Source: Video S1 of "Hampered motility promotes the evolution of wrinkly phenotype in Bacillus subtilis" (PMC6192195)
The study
The authors grow B. subtilis with and without working flagella as pellicles (floating biofilms at the air-liquid interface), isolate derivatives with altered colony shape, and study their SinR protein, a repressor of biofilm matrix genes, and their competitive fitness.

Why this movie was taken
To follow pellicle formation by a non-motile strain and its derivative, each grown without the other. Left dish (label "hag"): Δhag, lacking flagellin. Right dish (label "hagWS"): isolate ΔhagWS2, derived from Δhag and carrying the SinR substitution L99S. Each dish holds a mixture of two otherwise identical strains, one making GFP (green) and one mKATE (red) constitutively; these colours label cells, not matrix. How the fluorescence was combined with the greyscale view is not stated. Still cultures in MSgg medium, 30 °C, 35 mm petri dishes, only partly in view. One image every 30 min; the printed clock (h:min) runs from 00:00 to 47:30. No scale bar.

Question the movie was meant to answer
When does a pellicle appear in each dish, and how do the two dishes compare over time?

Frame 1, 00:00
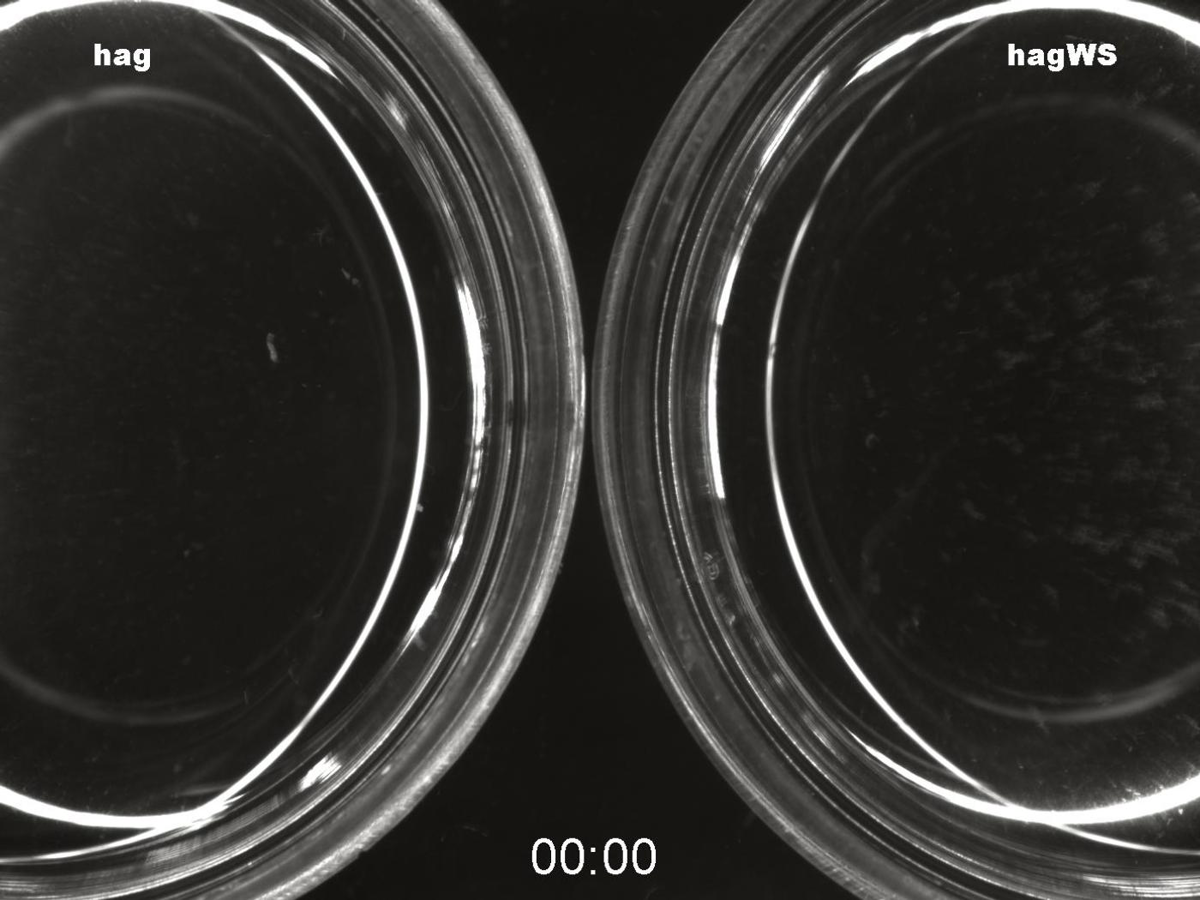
Two still cultures of *Bacillus subtilis* are starting out as liquid suspensions, with no pellicle yet in either dish. As cells grow and respire, they deplete oxygen in the medium, so the air-liquid interface becomes the best place to live. Motile cells are known to swim there by aerotaxis. Both strains here lack flagellin, so their cells must arrive passively, by diffusion, liquid currents or growth of those already near the top. To stay there as a floating sheet, they need matrix: exopolysaccharide and TasA fibres, made from operons that SinR represses until SinI antagonises it. The hagWS cells carry SinR L99S, which probably loosens that repression, so the comparison asks whether altered matrix control changes when and how a non-motile population colonises the surface.

At 00:00 the medium in both dishes is dark and see-through, with no film or wrinkles and no detectable GFP or mKATE signal, as expected of a sparse inoculum. The hag liquid is nearly featureless apart from a few specks. The hagWS liquid holds many faint, wispy flecks, possibly clumps of matrix-bound cells carried over with the inoculum, although suspended debris or marks on the dish could look the same. If they are clumps, they could seed the pellicle.

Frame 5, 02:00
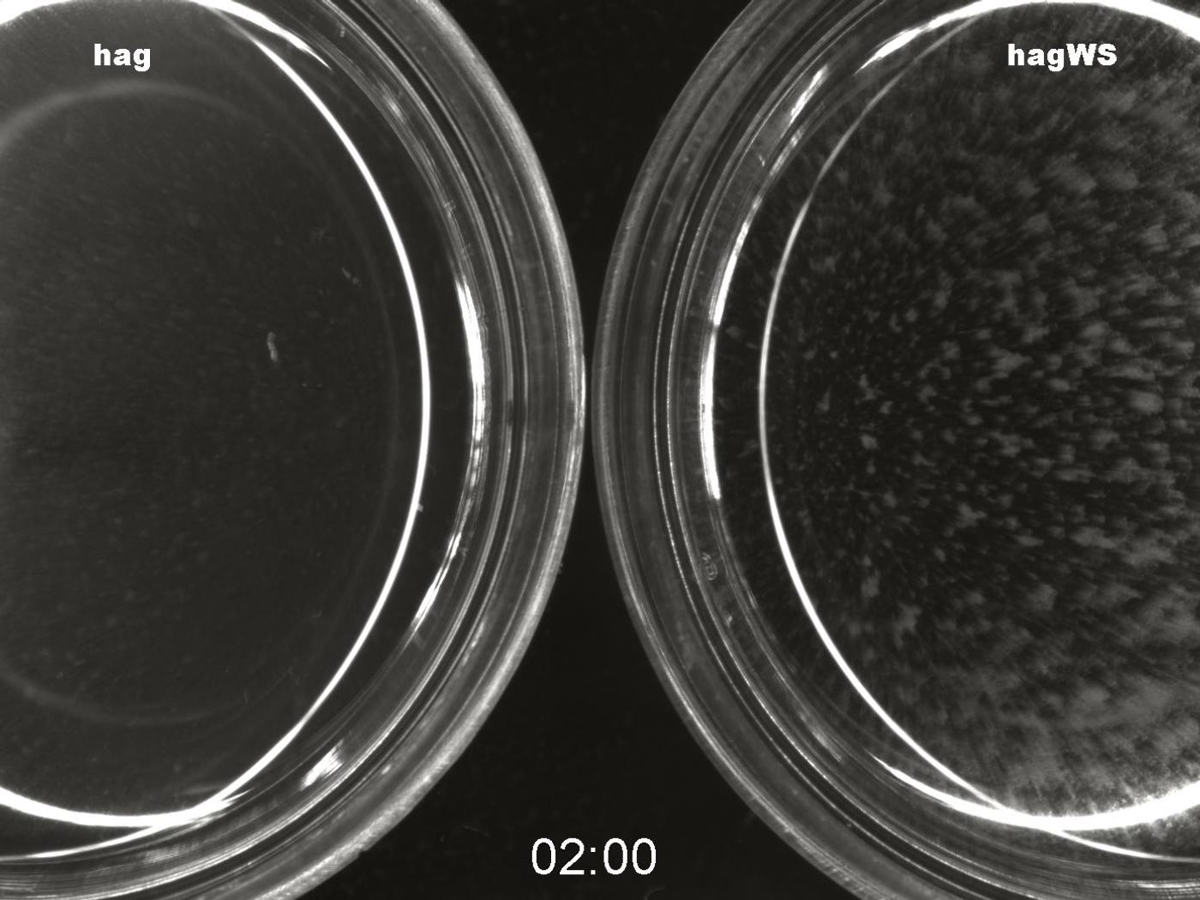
The hagWS population is growing as aggregates, while the hag population is growing mainly as dispersed cells. The hagWS flecks hold their relative positions as they brighten and spread, with many new ones becoming visible between them. Change is slight at first and much stronger after 01:00, as multiplying cells would produce. This makes inert debris or dish marks an unlikely explanation for most of them. Daughter cells are probably staying bound by matrix or unseparated as chains, as expected if L99S weakens SinR repression, though settling cells could also enlarge the clumps. Toward the near wall of the dish, neighbouring clumps are merging into a hazy patch.

The hag medium has become only faintly and evenly cloudy, which fits separate cells dividing in suspension. Neither dish has a continuous film or wrinkles, and this top view cannot show whether the hagWS clumps are floating or resting on the bottom, so they are not yet a pellicle.

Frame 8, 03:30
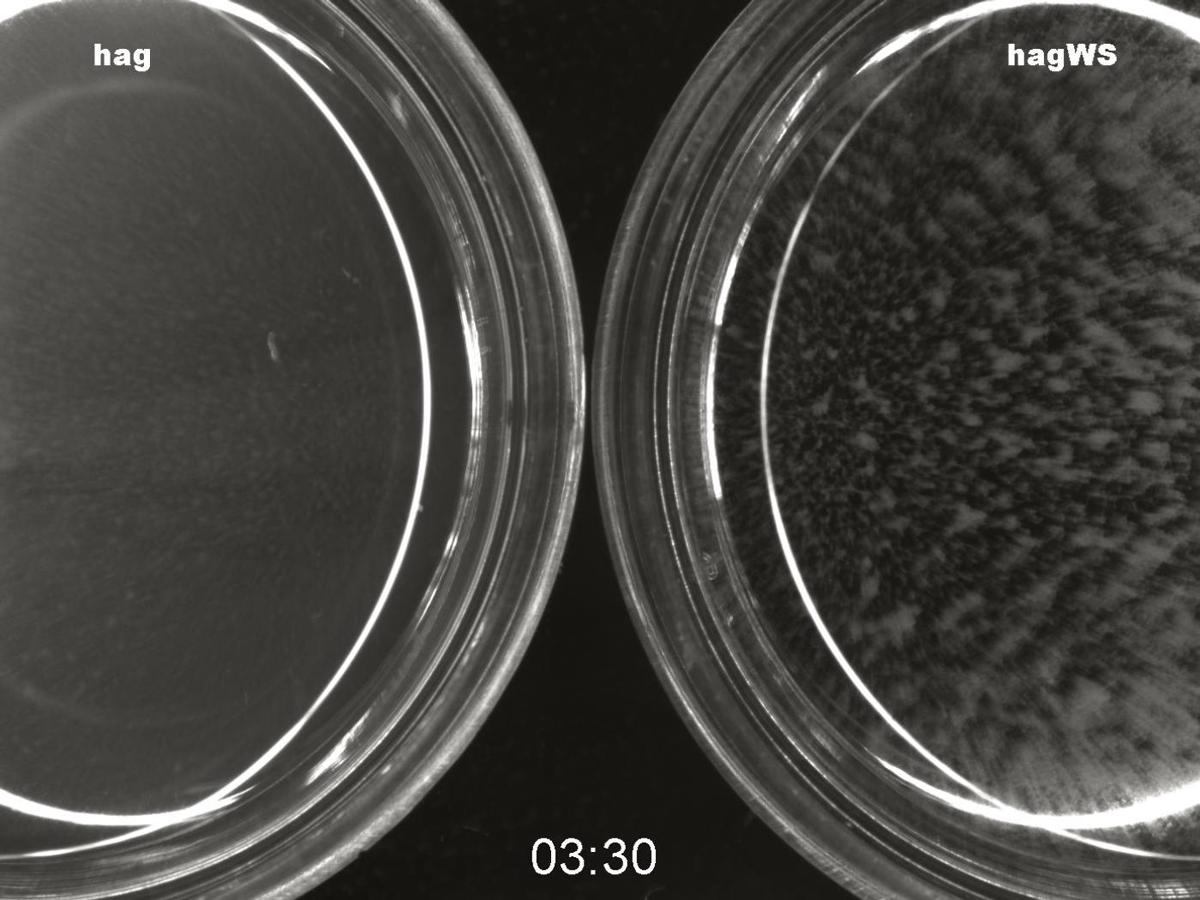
The two populations keep diverging in how they grow: the hag cells fill the liquid, while the hagWS cells add to their clumps. The hag medium turns steadily and almost evenly cloudier, and the ring in the dish floor fades behind it, as expected if separate cells or short chains are multiplying throughout the liquid. Its fine mottling could be small cell groups or uneven density from slow currents.

The hagWS clumps widen and link into a patchy network, many keeping their positions, so growth in place probably contributes more than drifting together. The gaps between them stay dark, suggesting that few cells are free in the liquid. That fits daughters being retained by matrix or as unseparated chains, though matrix itself is not labelled here.

Neither dish has a continuous, wrinkled pellicle. The depth of the hagWS network is still unresolved, so joining clumps do not yet show colonisation of the air-liquid interface.

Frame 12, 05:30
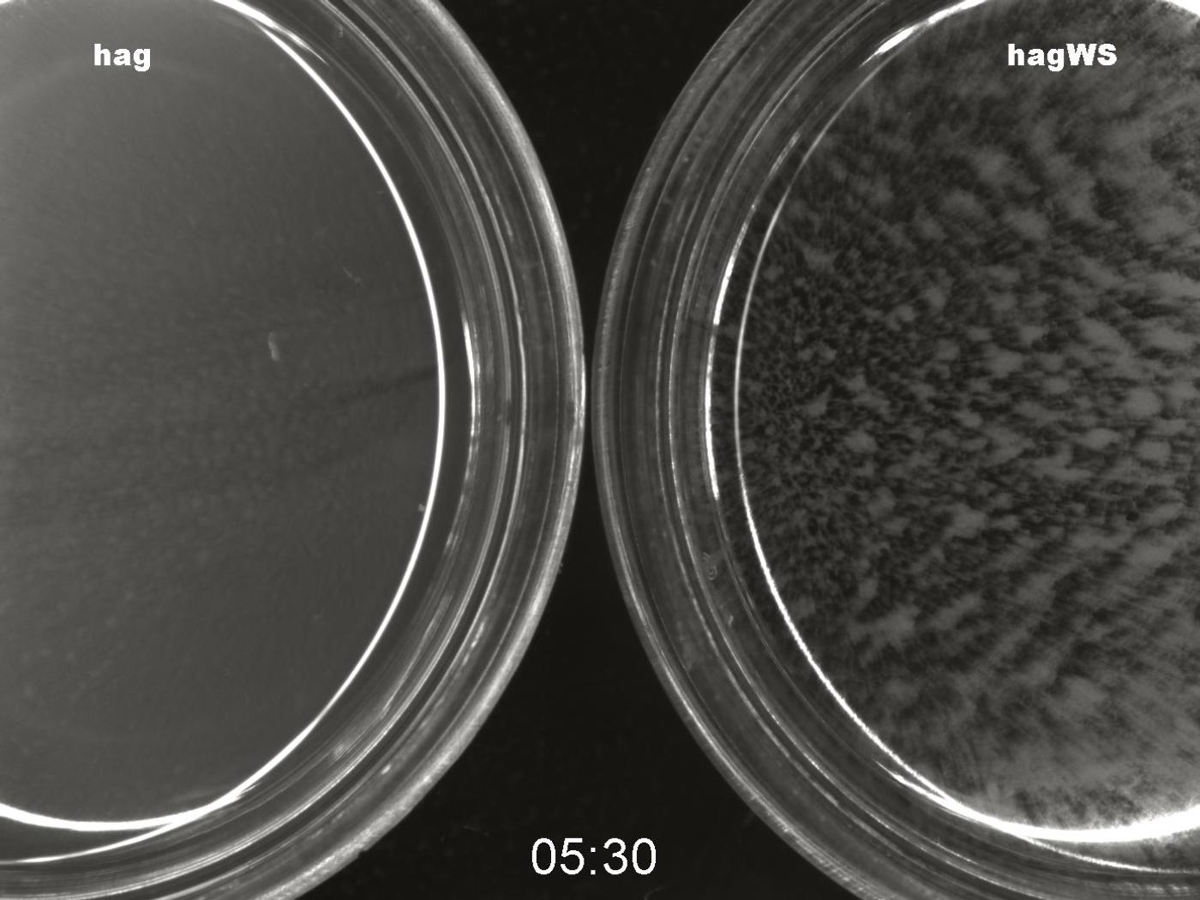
Both populations are still dividing, and both liquid surfaces are now changing. The hag liquid grows cloudier until the ring in the dish floor is almost lost behind suspended cells, and its faint darker streaks are probably slow currents. The hagWS clumps barely move or enlarge, but the gaps between them turn greyer, so some cells may now be free in the liquid or filling in the network.

The bright curve inside each dish, probably light reflected from the meniscus, stays nearly still until about 04:30, then shifts toward the wall, further in hagWS. Cells are probably secreting surfactin, a surfactant induced by quorum sensing that lowers surface tension and flattens the meniscus; steady evaporation fits this late onset less well.

By 05:30 the hagWS curve is also finely jagged, while that of hag remains smooth. This could be the first hagWS material roughening the interface. Its smoothness until then suggests that most clumps lie below the surface. Neither dish shows a definite pellicle.

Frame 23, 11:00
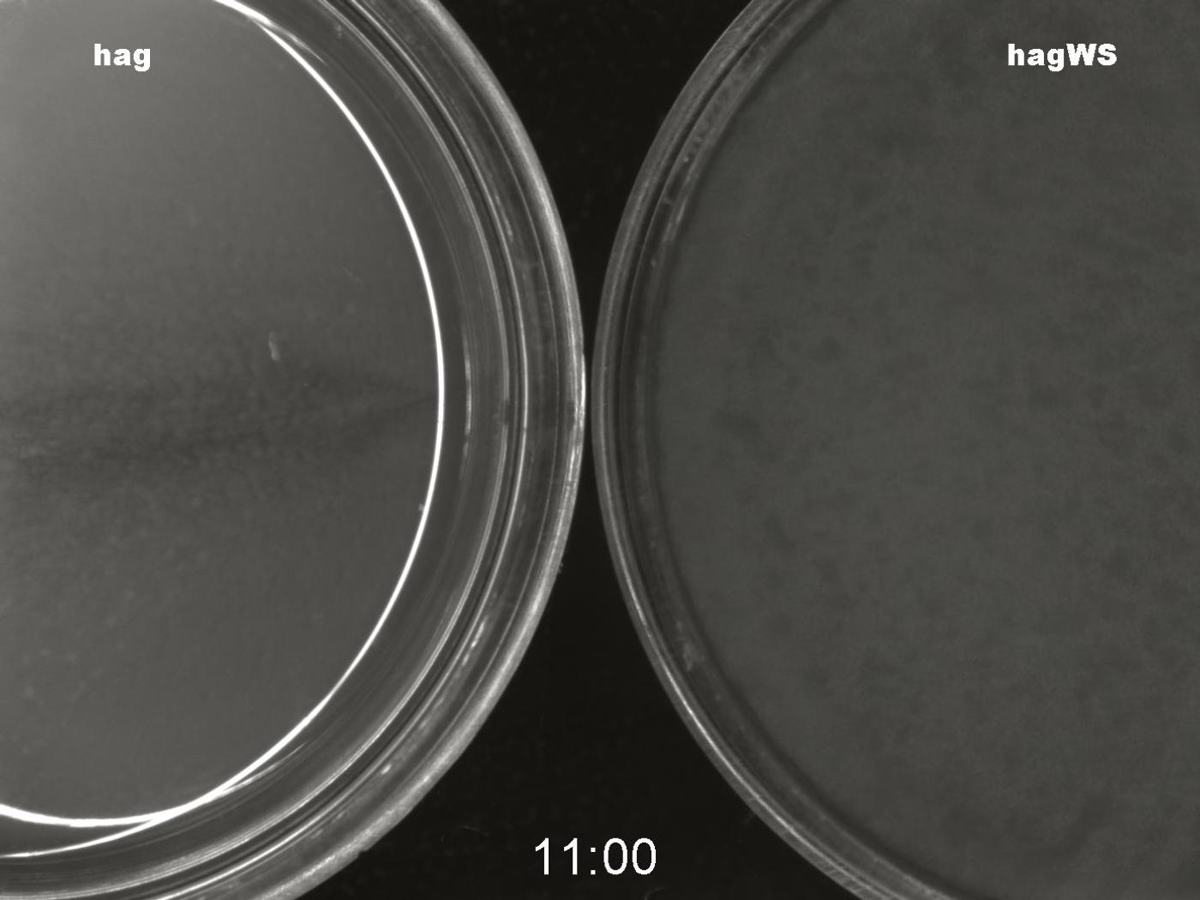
The hagWS population has now colonised the air-liquid interface, while the hag population is still in suspension. By 06:30 the meniscus reflection in hagWS turns grainy, then breaks up and is almost gone along the side wall by 08:00, so material is roughening a once mirror-smooth surface. The clumps keep their positions beneath it. By 09:00 a haze veils them, and by 09:30 to 10:00 a nearly continuous matte sheet reaches the wall. Its patchiness does not repeat the clump pattern, which supports the clumps lying deeper. This is a young, still unwrinkled pellicle. A very faint GFP and mKATE tint appears by 10:30 to 11:00, probably as labelled cells concentrate at the surface.

Without swimming, cells probably reached the surface by growth or slow currents, then stayed because weakened SinR repression provides matrix early. L99S lies in the C-terminal region SinR uses to multimerise, and in earlier work the variant protein could not be detected and was judged unstable (PMC6123443), so these cells may simply hold too little SinR. The dimming after 09:30 affects only hagWS, so it probably reflects a changing, possibly water-repellent BslA-coated surface rather than lost cells.

The hag surface keeps its smooth reflection, with only drifting streaks beneath. Its cloudiness has risen little since about 07:00, so growth in suspension is probably slowing, and no film is detectable.

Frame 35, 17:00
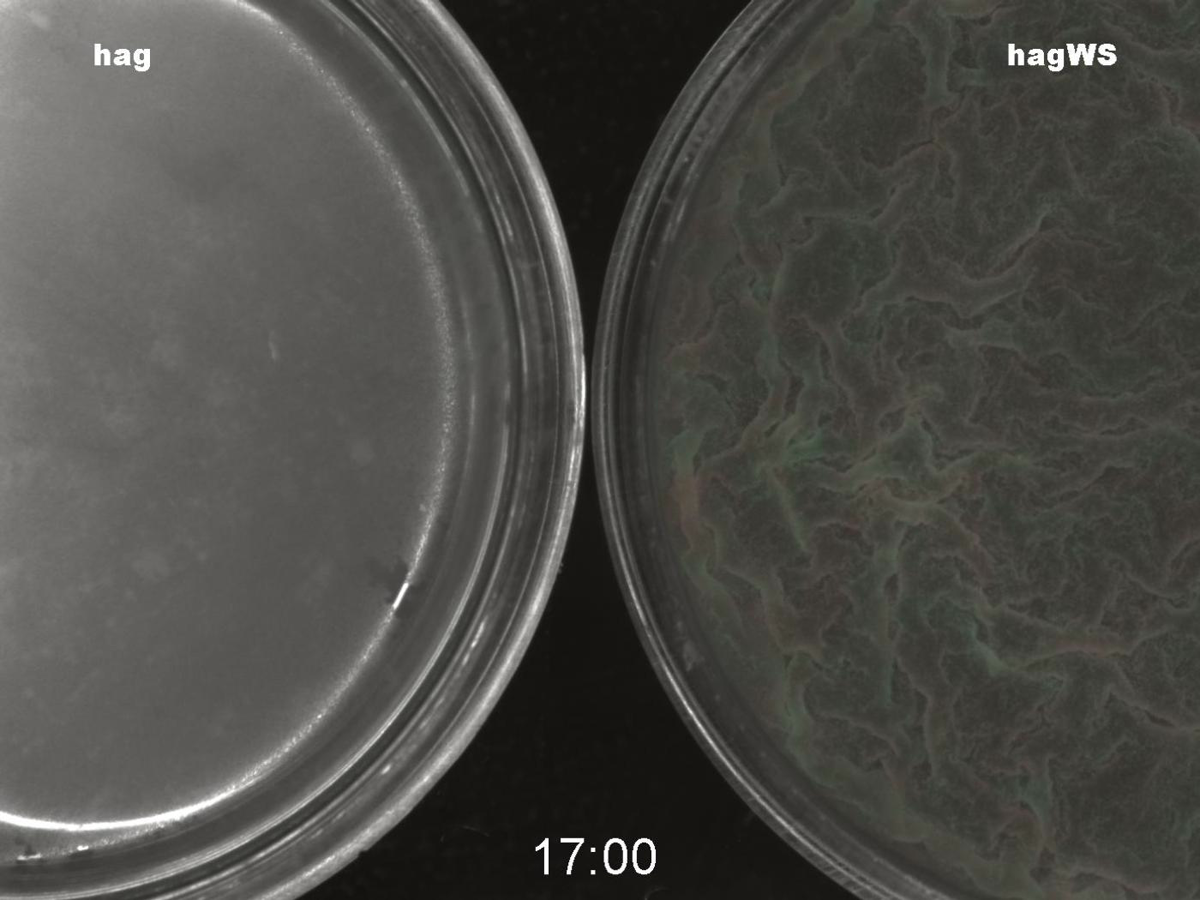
The hagWS pellicle has become a stiff sheet that buckles under its own growth, while the hag population is only now reaching the surface. Until 13:00 the hagWS film turns more even and hides the clumps. From about 12:00 parts of it also slide toward the near wall, so it is already expanding unevenly. The first fine wrinkles appear by 13:30, cover the sheet by 15:00, then deepen while the sheet keeps sliding, by up to about 1 mm if the dish is 35 mm across; motion nearly stops by 17:00. Such rapid onset fits a mechanical threshold: dividing cells and swelling matrix expand a film confined by the wall until compression folds it. Local cell death is known to focus wrinkles in *B. subtilis* colonies, but is not visible here. GFP and mKATE signals strengthen in separate small patches along folds, probably where cells stack up, and suggest that non-motile daughters stay near their kin.

In hag, the meniscus reflection turns grainy along part of the wall by 15:30 and breaks up along most of it by 17:00, about 9 h after hagWS. The streaks vanish too, probably because a thin film immobilises the surface and damps currents. A short smooth stretch probably marks a remaining gap.

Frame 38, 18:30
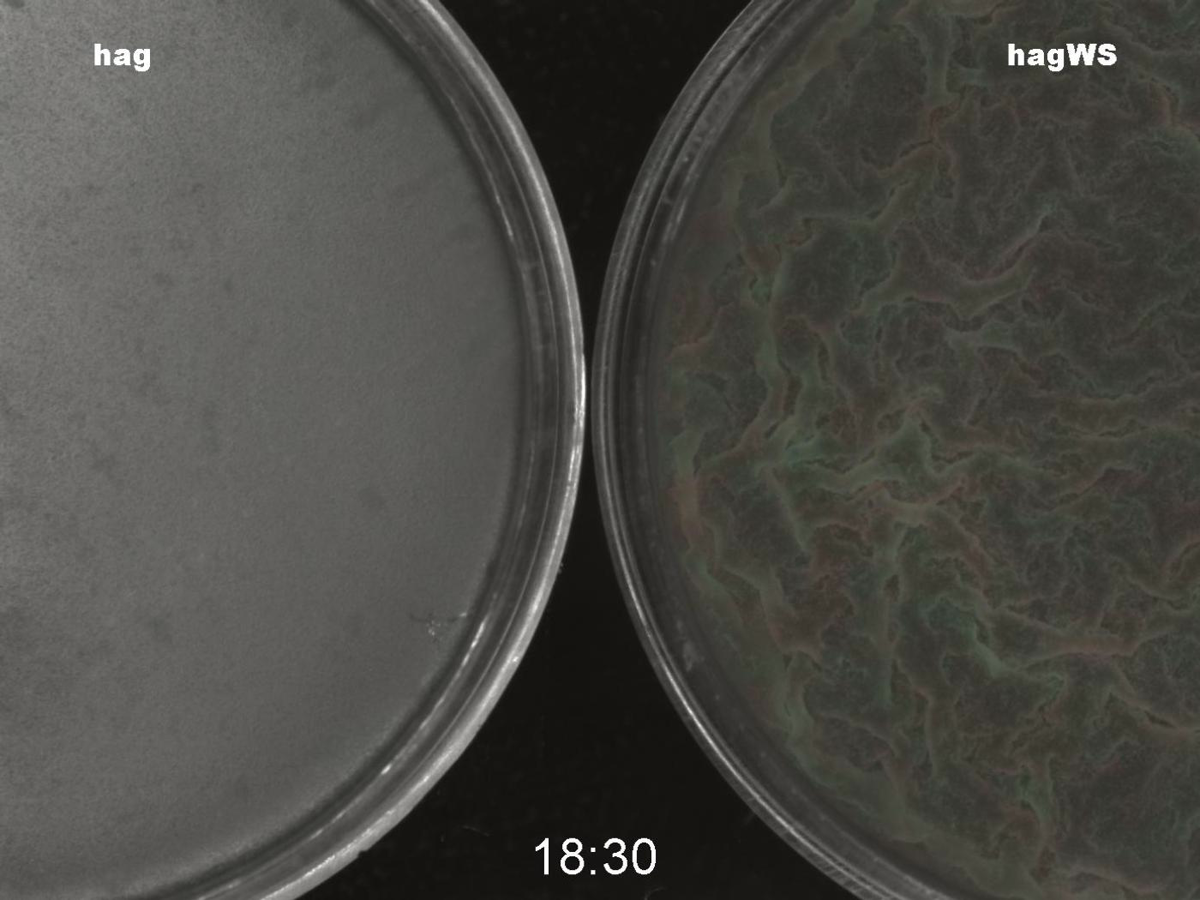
The hag population now closes its own sheet over the liquid, giving a young, unwrinkled pellicle. By 17:30 the meniscus reflection has faded to a dull band, and by 18:00 it has almost vanished as a matte layer reaches the wall. The pale patches in the liquid below are veiled, and by 18:30 the surface has a fine, even grain and has begun to dim. The last smooth, shining stretch shrinks to a few glints, supporting its reading as a closing gap. A ragged, branched dark patch, probably thin film, is sharp from 17:30 to 18:00 and then loses contrast.

From clear roughening to a nearly continuous sheet took hag about 2.5 to 3 h, against about 3 to 3.5 h in hagWS. Closure is therefore similarly fast in both, and hag's delay lies mainly in starting. Wild-type SinR probably kept matrix genes repressed until enough cells made SinI; cells from the dense suspension, growth across the surface, or both could then have closed the sheet.

The hagWS folds stay in place while GFP and mKATE signals strengthen modestly in the same patches, consistent with thickening or reporter accumulation and little mixing.

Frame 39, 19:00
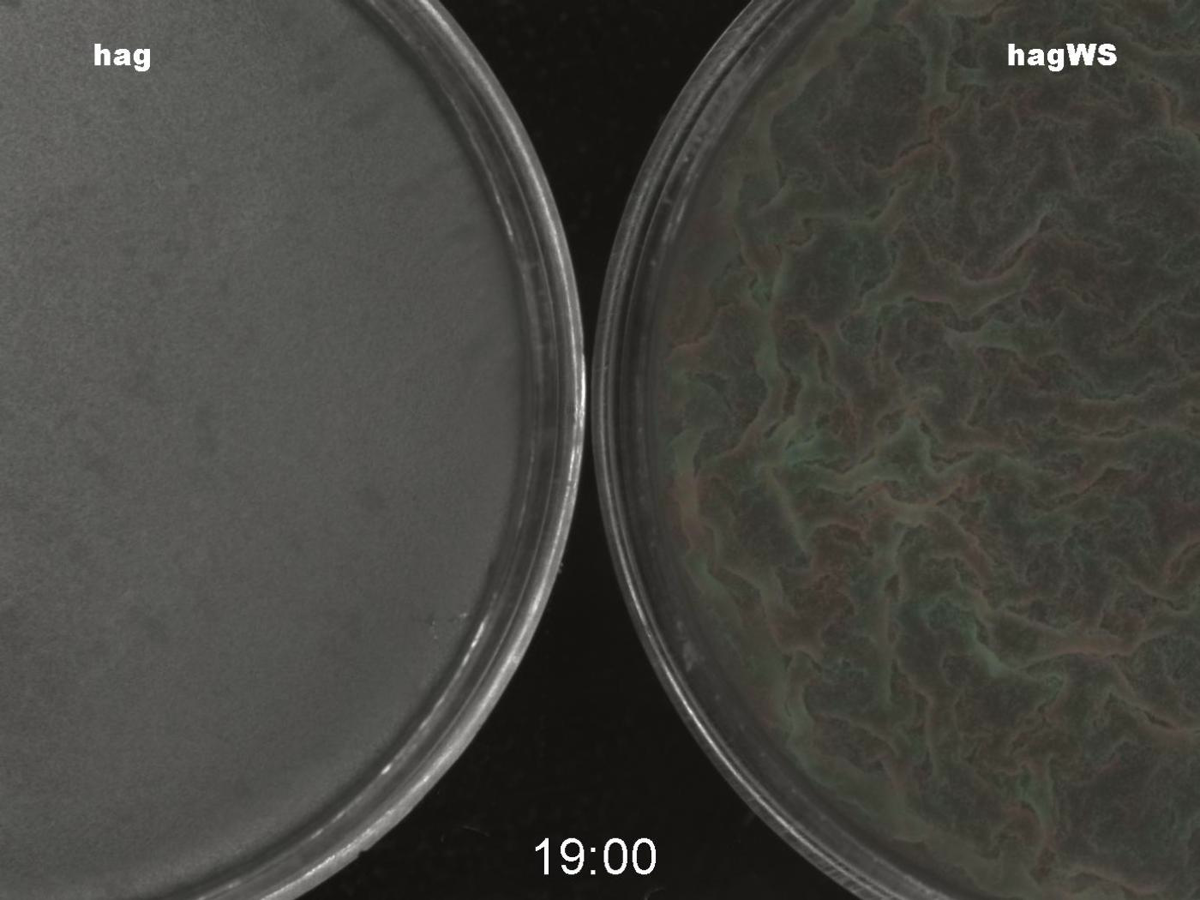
The hag pellicle has moved from closing over the liquid to maturing as a sheet. Within half an hour it dims across the dish while hagWS keeps its brightness, so the cause lies in the hag film rather than the lighting. The hagWS sheet dimmed in the same way soon after it closed, so this looks like a shared stage that hag reaches about 8.5 h later. Cells are unlikely to be lost that fast. More probably the top of the film is changing how it scatters light as matrix builds up, perhaps with a BslA coat, though neither is labelled here.

The hag grain also becomes a finer, faintly thread-like mesh, possibly bundled cell chains or the first tiny buckles, and the darker patches blur as thin areas probably fill in. No true folds are visible, so compression is probably still below the buckling threshold. The hagWS folds and their GFP and mKATE patches are essentially unchanged.

